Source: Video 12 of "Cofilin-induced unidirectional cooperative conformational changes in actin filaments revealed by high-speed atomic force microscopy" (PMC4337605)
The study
The authors image purified actin filaments lying on a positively charged lipid bilayer over mica, add cofilin (a protein that binds and can sever actin filaments), and follow filament shape, cofilin binding and filament breakage in real time.

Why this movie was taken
It covers the high end of a range of cofilin concentrations. Proteins are rabbit skeletal muscle actin and human cofilin 1, in F buffer (pH 6.8) with 1 mM ATP. Separate sequences are joined, with text cards: about the first three quarters are at 1 µM cofilin, the last quarter at 650 nM. There is no fluorescent label; colour shows height (Z-scale 0–12 nm, brighter is taller). Arrowheads, where present, are added by the authors: white, cofilin clusters; red, blue and green are reserved for breaks inside a cluster, in the bare half helix next to a cluster, and in bare filament farther away. Not every colour need appear. Imaged at 2 frames/s, played at 5 frames/s; the file contains repeated frames. No clock or scale bar is known for the file.

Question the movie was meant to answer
At high cofilin concentrations, how is cofilin distributed along the filaments, and do the filaments break, and if so where?

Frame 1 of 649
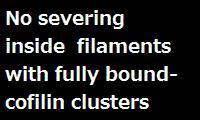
Actin filaments are two-stranded helices of actin subunits whose crossovers, about 36 nm apart in bare filaments, stand up as regular peaks when a fine tip traces them by AFM. Cofilin binds at the side between neighbouring subunits of a strand, preferring those that have hydrolysed ATP and released phosphate. Other work shows that it binds cooperatively, so it gathers into clusters, and that it overtwists the helix, shortening the half helix to roughly 27 nm and making the filament thicker. A cluster should therefore read here as a taller stretch with closer-spaced peaks.

In cells, cofilin severing helps turn over old actin networks. In other studies, breaks fall mostly at or near boundaries between decorated and bare actin, where twist and stiffness mismatch. High cofilin can paradoxically spare filaments, because nearly complete decoration leaves few boundaries. This experiment tests that idea at 1 µM and then 650 nM, with filaments held on a positively charged lipid bilayer, whose attachment could itself restrain twisting or add strain.

No filament is visible yet: the opening card states the authors' conclusion, that fully cofilin-bound filaments do not sever internally. Decoration, and whether any filament breaks, remain to be judged from the frames that follow.

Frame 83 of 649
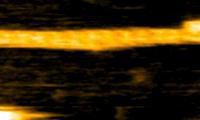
At 1 µM, cofilin has apparently decorated these actin filaments almost end to end: each stretch in view is thick and tall, with half-helix peaks evenly spaced at a distance slightly less than the filament's apparent width, and none shows a step down to a thinner, bare half helix or a place where the spacing widens by a third. Cooperative binding has probably let clusters grow until they merged, leaving few of the boundaries where twist mismatch concentrates. Without a scale bar, shortening of the helix to about 27 nm cannot be measured here, and the apparent width includes the breadth of the tip.

No gap opens inside a filament in the frames seen. The view moves from stretch to stretch, so this is intactness across samples, not one filament followed throughout. Several free ends come into view, blunt or tapering, one of them beside an intact neighbour, but each was already there when its field appeared and no break producing one was seen. The latest filament bends slightly and its peaks are less distinct, yet it stays continuous; tip noise or movement on the bilayer could blur them, so this is not evidence of cofilin loss.

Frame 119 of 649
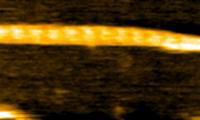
The same cofilin-decorated filament stays whole through this interval while it flexes on the bilayer: one end swings sideways into a gentle curve and no gap opens, so decorated actin here tolerates some bending. The half-helix peaks, indistinct before, come back as an evenly spaced row of about nine or ten. That supports the earlier caution that their blurring came from movement or tip noise, not cofilin loss. A bare stretch should show peaks about a third farther apart and a lower height, and none appears, so decoration looks continuous along the resolved length. Few or no twist boundaries would then be available for severing.

The displaced end becomes taller, then varies in height, with its peaks poorly resolved. That is probably lifting off the bilayer or overlap with other material, as loose bodies come and go nearby. A bare–decorated boundary is less likely, because the lower side still carries the closely spaced pattern.

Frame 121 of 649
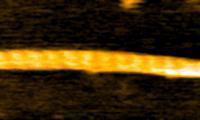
The decorated filament did not visibly change. It remains continuous, with the same gentle bend and the same row of about ten half-helix peaks. The peaks keep their spacing and their positions along the filament, so the helix has neither slid lengthwise nor visibly changed twist. Their lower contrast is no greater than the flicker seen before and does not suggest cofilin loss.

The filament's sideways jump is probably a shift of the imaged area, because a faint body on the bilayer beneath it appears to move by a similar amount. It should not be counted as another flexing event.

The tall patch along one edge near the curved end and a small bump farther along both keep their places on the filament. Stably attached material or a neighbouring filament lying alongside now seems more likely for the patch than a briefly lifted end, though height alone cannot identify it. No break has formed beside either feature.

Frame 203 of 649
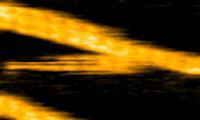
The cofilin-decorated actin stays continuous, while one filament's free end swings on the bilayer. The first filament straightens and its end tilts the other way, with closely spaced half-helix peaks preserved and no gap. Its tall edge patch disappears early, so it was not stably attached; brief overlap or lifting fits better.

The view then changes to another field, where a free-ended arm registers as broken scan lines and once slants toward a neighbour, then lies still enough to show a blunt end with peaks almost to the tip, then streaks again. Those streaks are the loose end moving between scan lines, not severing, and probably reflect thermal motion where bilayer attachment is weak. A brief shift of the view shows that this neighbour also has a free end of its own.

By the latest frames the view centres on the strand that the loose arm joins. On the side from which the arm diverges, that strand is about one and a half times as wide as a single filament; past the contact only about one filament's width continues. It is therefore probably two decorated filaments lying side by side, with one ending or overlapping near the contact. The loose end was present when this field appeared, so its origin is unknown. It shows no obvious shortening, and neither bending nor contact has visibly broken decorated actin.

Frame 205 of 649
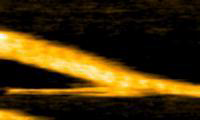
The cofilin-decorated actin shows no break. The broad strand, probably two filaments side by side, runs unbroken to its contact with the free-ended arm, and beyond the contact a single filament's width continues, with a short row of closely spaced half-helix peaks standing out. Decoration therefore probably continues on both sides, and the contact persists without visible severing there.

All the filaments move the same way across the field, so this is mainly another shift of the imaged area, not filaments gliding over the bilayer. The displacement is larger in the first scan lines than in the last, which suggests the shift happened during the scan. That would squeeze apparent width, most of all in nearly level stretches, so the narrowing beyond the contact combines a step from two filaments to one with this squeeze. The peaks remain tall there, so it should not be read as cofilin loss.

The free end still registers as streaks and reaches about as far along as before, so it is probably still mobile and not obviously shortening. Its thinner trace may mean fewer crossings by the tip, or the same squeeze.

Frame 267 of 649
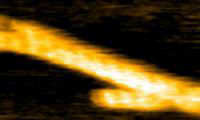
The free-ended filament comes to rest, and the arm that can be traced beyond its contact becomes much shorter in a single step. It first registers as several separate streaks at nearly constant reach, still swinging between scan lines. About a third of the way through, between one image and the next, it becomes a compact, blunt stub with about two or three peaks, roughly half its former reach, and then holds that length. The broad strand barely moves as this happens, so a shift of the imaged area cannot explain it.

The arm loses roughly three half helices, some thirty or more subunits, probably within half a second. Subunit loss from an end seems too slow for that: in other work, saturating ADF removes at most about 17 subunits per second from a barbed end [PMC5505869]. The outer part may have broken off, lifted beyond the tip's tracking, or slid alongside the neighbour. No gap or separated fragment was seen, so severing is unproven. A shorter free arm would bend less, which fits its new stillness.

The broad strand remains continuous. Where it can be resolved it carries two rows of peaks and is about half as wide again as a single filament, so it is probably two decorated filaments lying side by side. Its taller contact region probably reflects overlap, though the stub also looks taller. A dip on the strand's far edge, at the end away from the contact, appears midway and stays; it is not a break, and could be where one of the two filaments ends.

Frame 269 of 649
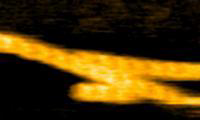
One of the two side-by-side decorated filaments no longer covers its partner along the stretch before the contact. There the broad strand is suddenly a single filament's width, with one row of half-helix peaks, while beyond the contact two continuous arms diverge as a fork. Each arm is about as wide as a whole filament, so these are separate filaments parting, not one helix splitting into its strands. The companion's end now shows as a shoulder on the long filament near the contact, at least four half helices from where it had reached.

The companion may have peeled off and slid along its neighbour, or lost its outer part. No gap or loose fragment is seen, and time may have been left out at this step, so severing is not shown. The long filament itself runs through without a break.

The stub has moved along with part of the scene, so the imaged area has also shifted, but a shift cannot halve the strand's width: the stub's own width is unchanged. It keeps its blunt tip and roughly its length, so its shortening has not progressed. The lower arm's abrupt thinning follows the scan lines and is not good evidence of bare actin.

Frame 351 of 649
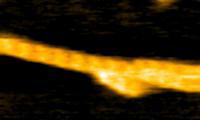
The free end of the decorated filament is mobile again, and the long filament beside it stays whole. First, while the stub still lies blunt and still, the companion's shoulder on the long filament withdraws in one step by about three to four half helices, back to the contact. Peeling or sliding of the companion, or loss of its end, would all do this; no fragment is seen.

The stub later streaks, swings away from its neighbour, and folds back as a tall, short piece against the long filament. It ends as a wedge, either a sharply bent end or one moving during the scan. Thermal motion where bilayer attachment is weak probably drives this, so its earlier stillness was temporary and not good evidence that shortening had stiffened it.

Beyond the contact the two arms close, reopen and close again, which fits separate filaments lying side by side. When they part they look like an X: the stub may cross into the upper arm while the long filament continues into the lower one. The upper-edge notch could be that crossing or simply where the withdrawn companion now ends; either way it is not damage to the long filament.

The long filament keeps its regular, closely spaced peaks up to the junction, and no gap appears. The wedge's smaller reach does not establish further shortening.

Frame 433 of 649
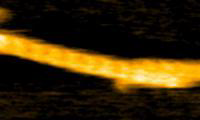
The cofilin-decorated long filament stays whole, while the free piece beside it shrinks in steps. The wedge first becomes a compact, tall piece, about one or two half helices long, with streaks trailing along one side. For a few images it stands almost clear of the long filament, with only low signal between them, then touches it again. It may therefore be a nearly separate piece, or an end attached only by material too low or too mobile to resolve.

A little past midway the piece drops in height in a single step, from taller than the long filament to lower than it, and stays low; the filament's own height does not change. By the latest frame little more than a nub remains. So abrupt and lasting a drop suggests that overlapping or folded-up material left or lay down, not gradual subunit loss. Cofilin loss could lower the piece too, but without resolved helix peaks on it this cannot be tested. Streaking suggests it is still loosely held. No fragment is seen travelling away, so severing remains unproven.

The long filament keeps its closely spaced peaks up to the junction and curves slightly without a gap. The upper-edge step comes and goes, sometimes as a square shoulder, which favours a second filament ending there, lying alongside, with the stub a separate piece.

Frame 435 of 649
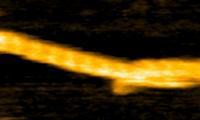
The decorated long filament stays whole, and the free piece beside it partly recovers, from a faint nub to a slightly larger, taller, square-ended protrusion. It regains only the low height it had held before the last dip, not the height it had as a compact, tall piece. The dip was therefore probably a loosely held end moving or lifting between scans, while the earlier abrupt drop has not been reversed.

Beyond the contact, a shallow groove now separates a narrow lower ridge from the broader band above, and the upper-edge notch is clearer. Both fit filaments lying side by side and momentarily better resolved, not a helix splitting or breaking. The lower ridge appears to run back toward the protrusion, so the protrusion could be that filament's end, but their connection remains uncertain.

The long filament's closely spaced half-helix peaks stand out again up to the junction. Decoration therefore probably persists there, with no gap at the bend or contact.

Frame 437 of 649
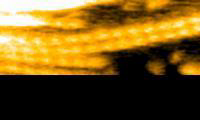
The sequence cuts to a new field, where several actin filaments lie packed side by side in a bundle. Two neighbours running out of it carry rows of half-helix peaks with nearly the same spacing, slightly offset from each other. Both helices therefore seem to have the same twist along the resolved length, with no wider-spaced, lower stretch to mark a bare–decorated boundary. That fits near-complete cofilin decoration, though without a scale bar the even spacing alone cannot prove it. The charged bilayer probably helps hold the filaments close, and cofilin may also favour bundling.

One filament ends bluntly along the bundle's lower side. Its end was present when the field appeared, so it is not evidence of a break. The rounded bodies nearby could be aggregates or short actin–cofilin pieces, but nothing shows that they came from these filaments. The saturated mass beside the bundle is probably stacked filaments or aggregate.

The earlier mobile end leaves view with its origin and shortening unresolved.

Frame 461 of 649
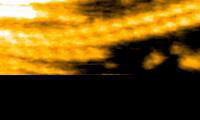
Most of the bundle stays intact, but its lowest filament loses contact with its neighbour or loses part of its end. A narrow gap widens between them late in the interval. By the latest frame, the outer part of the lowest filament is gone from where it lay and a small isolated body sits near its former tip. The filament may have peeled away and swung beyond the imaged strip, or a short stretch may have broken off or dissolved. The strip's edge cuts across it, so severing cannot be established, nor can a cofilin boundary be located.

Midway, closely spaced half-helix peaks resolve on several neighbouring filaments, reaching almost to the blunt tip of the one ending inside the bundle. That supports near-complete decoration beyond the two outer filaments. This blunt end does not visibly shorten, so rapid depolymerisation is not evident there.

The nearby rounded body becomes longer and lumpier in place, probably a loosely held aggregate turning or deforming.

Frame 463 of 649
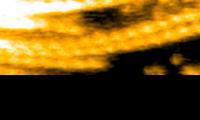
The bundle of cofilin-decorated actin did not visibly change. The filaments, the blunt end and the rounded bodies all move by about the same amount in the same direction, so the imaged area has shifted and the filaments have not glided over the bilayer. The half-helix peaks on the two outer neighbours keep their spacing and their offset from each other, so neither helix has visibly slid or changed twist.

The filament ending inside the bundle keeps its blunt tip in the same place relative to its neighbours, with no sign of subunit loss from that end over this short step.

The shift carries most of the lowest filament, and the spot where the small isolated body lay, out of the strip. Whether that filament peeled away or broke therefore cannot be followed further here, and the lumpy body's flattened shape is only the strip's edge cutting across it.

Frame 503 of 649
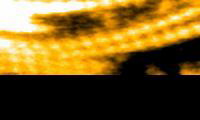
The two outer neighbours in the bundle stay continuous and decorated, but a short filament inside it loses its outer part. That piece runs from the tall mass toward the dark gap beside the outer pair. It first holds its length and briefly shows peaks almost to its end, then midway, between one image and the next, it loses roughly one and a half half helices, and does not recover. The blunt-ended filament nearby and the outer pair barely move, so a shift of the imaged area does not explain it. A short stretch may have broken off, lifted or slid under the mass; no break is seen, and its decoration is not resolved well enough to locate a cofilin boundary. Material across the gap now lies closer to the mass, but whether it is the missing piece is unknown.

The blunt-ended filament keeps its length, so its end is not visibly depolymerising. A small loose body wanders toward that tip without clearly joining it.

Peaks on the outer pair are taller and sharper in the latest frame, but so are those on other filaments and the spacing is unchanged. Better tracking is likelier than new cofilin binding.

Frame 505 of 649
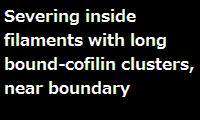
No actin is in view: the 1 µM sequence has given way to a card announcing severing near the boundary in filaments with long cofilin clusters. This is the authors' conclusion and still has to be checked. At 1 µM, no clear gap opened inside a well-resolved decorated filament, although the losses at a few loose ends or short pieces remain unexplained.

The next filaments are probably the 650 nM ones. With less cofilin, clusters should grow long without always merging, so bare stretches and their boundaries would persist. There, overtwisted, more flexible decorated actin meets stiffer bare actin, and strain could weaken contacts between subunits.

A convincing break needs a tall stretch with closely spaced peaks, a step down to lower, wider-spaced ones, and then a gap opening nearby. Which side it opens on matters: inside the cluster, or in the neighbouring bare half helix. These will be different filaments, so the comparison is between samples.

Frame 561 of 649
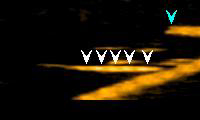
The actin filaments now break convincingly near cofilin boundaries, probably at 650 nM. The first carries a long cluster, six half-helix peaks marked by the authors, mostly about a fifth closer together than the lower peaks of the bare stretch beside it; one gap, between the third and fourth, is often nearly as wide as bare, so decoration may be incomplete there. Just before the break another filament or tall body comes alongside, and the decorated arm swings so that the filament bends more sharply near the cluster's edge. It then breaks inside the cluster, between the fourth and fifth peaks. Two decorated half helices remain on the surviving piece at first, but in the next image only one does, so a further half helix is lost from the new end, by a second break or very fast dissociation. After that the end holds its length. The piece in the lower corner had arrived before the break, so it is probably a different filament, and the lost fragment is not seen.

In another field, a filament with a free end breaks just beyond its five-peak cluster, in the bare half helix marked by the authors. The whole cluster leaves with the detached piece, which comes to lie beside a neighbouring filament. Its thin, streaked shape suggests it is moving as the tip scans, not losing cofilin.

So breaks fall on either side of a boundary. Twist and stiffness mismatch probably strains nearby subunit contacts, and bending may have added to it in the first case; near-complete decoration at 1 µM would leave fewer such places.

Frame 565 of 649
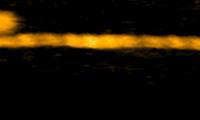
The severed, cofilin-carrying fragment leaves the break, and then a new filament appears, still whole, with what looks like a cluster in its middle. In the first field the fragment is gone from its place beside the neighbouring filament by the next image. That supports the earlier reading that it was loosely held and moving; it may have left the bilayer or moved out of view. The piece left behind keeps a blunt end in the one further image shown, too short a time to judge subunit loss there.

In the new field, the filament's central stretch is taller and thicker, with poorly resolved peaks that seem closely spaced. It steps down on both sides to lower actin, with wider-spaced peaks most evident on one side. This suggests a cofilin cluster with two boundaries, and so two possible sites of twist mismatch. No gap has opened at either. The tall body beside the filament is unidentified, and lies well away from the cluster.

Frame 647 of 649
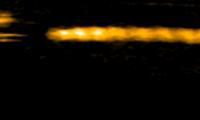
The actin filament breaks at one boundary of its central cofilin cluster, in the bare half helix the authors mark. Four closely spaced peaks, about a fifth closer than the bare peaks beyond, mark the cluster just before a gap opens beside it, while the opposite boundary, leading to wider-spaced bare actin, stays intact. The authors also mark a lone peak across the bare stretch as decorated, so this short bare stretch may have been strained from both sides, though its height alone is ambiguous: it is barely taller than bare actin. From the first broken image the gap is about as long as one bare half helix, so the ends recoiled or were displaced at once, or a little actin was lost with the break.

The cluster remains on the surviving piece with its spacing unchanged, and the new end shows no sustained shortening. Severing is therefore followed neither by obvious cofilin spread nor by rapid subunit loss. The peaks near the end grow taller for a while but fall back close to their former height by the latest frame, so this was probably slight lifting or changed tip tracking, not added cofilin.

The other piece becomes mobile: it slips alongside the surviving end, then withdraws as streaks. That contact is temporary and probably not rejoining.

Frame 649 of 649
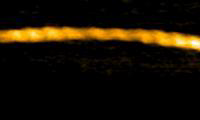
The severed filament has not rejoined. The imaged area has probably moved along it, because the cluster's three tallest peaks and the dips in the lower actin beyond them all shift by about the same amount with their spacing kept. This puts the broken end at or just past the edge of view, along with the mobile piece, so neither can be followed further.

The surviving piece stays continuous. The newly exposed actin carries lower peaks spaced roughly a third wider than the cluster's, as expected for bare helix. It then rises at its far end to tall, closely spaced peaks, probably a second cofilin cluster, though only two or so peaks are in view.

Decoration here is therefore probably patchy, unlike the near-continuous decoration at 1 µM. The boundaries still in view hold despite their likely twist mismatch and the gentle curve, so a boundary favours severing without making it immediate. Across the 650 nM sequences, the convincing breaks fell just inside a cluster or in the adjoining bare half helix.

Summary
Cofilin binds actin cooperatively, and other work shows that it overtwists the helix and shortens its half helices by about a quarter [PMC11296705]. Clusters therefore appear taller with closer-spaced peaks, and their edges with bare actin are probably strained. Repeated frames and the lack of a clock allow only frame numbers as times; successive distinct images are probably about half a second apart.

At 1 µM (to about frame 503), filaments looked decorated nearly end to end, with even peak spacing along every resolved stretch. Long stretches stayed whole while bending and touching neighbours (frames 83–435). Changes came at ends, in abrupt steps: a loose arm lost about three half helices of reach at 225–227, a companion lying along the long filament withdrew at 267–269 and again at 275–277, and the loose piece dropped in height at 397–399. In a bundle (frames 437–503), most filaments persisted, but the lowest one separated or lost its end by 461 and a short inner piece lost about one and a half half helices at 479–481.

In the later sequences, probably 650 nM, decoration was patchy. One filament bent, then broke inside its cluster (531–533), and another broke in the adjoining bare half helix (by 561). A third broke in the bare half helix beside its central cluster (by 597). By frame 649 the surviving piece still showed bare actin between decorated stretches.

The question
The movie answers this partly. At 1 µM, cofilin appears nearly continuous, and no clear gap opens inside a well-resolved decorated filament (frames 83–503). The abrupt losses at ends and short pieces (227, 269, 277, 399, 461, 481) could be breaks near ends, sliding, peeling or lifting, so severing there is not excluded. In the later sequences, clusters alternate with bare actin (clearest at 649) and filaments do break: once inside a cluster, between its fourth and fifth peaks, and twice in the neighbouring bare half helix (by 561 and 597). I saw no convincing break in distant bare actin. Three breaks in selected sequences cannot give rates or a preferred side, and decoration is inferred from height and spacing without a scale bar.

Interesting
1. New ends behaved differently after severing. In the first filament, broken inside its cluster, one more decorated half helix was lost by the next image (533–535) and the end then held; in the third, broken in bare actin, the cluster kept its spacing and the end did not visibly recede (597–647). An end made of decorated actin may be briefly brittle, while one near bare actin is not. Confidence is low: this is one case of each, end polarity is unknown, and the first filament had just been bent. Polarity-marked filaments could be followed longer, with and without free actin monomers.

2. The third break fell in a short bare stretch between a cluster and a lone peak marked as decorated, while other boundaries held. Strain from both sides may weaken short gaps more than single boundaries. Confidence is low: this is one event, and the lone peak is ambiguous. Breakage could be scored against bare-gap length in many filaments, at matched bilayer attachment.

3. Bundled neighbours at 1 µM kept nearly equal peak spacing with a steady offset (437–463). Cofilin may help align or stabilise side-by-side filaments, but the charged bilayer alone could pack them. Confidence in the spacing is moderate, in the cause low. Bundling could be compared with and without cofilin, on bilayers of different charge and in solution.

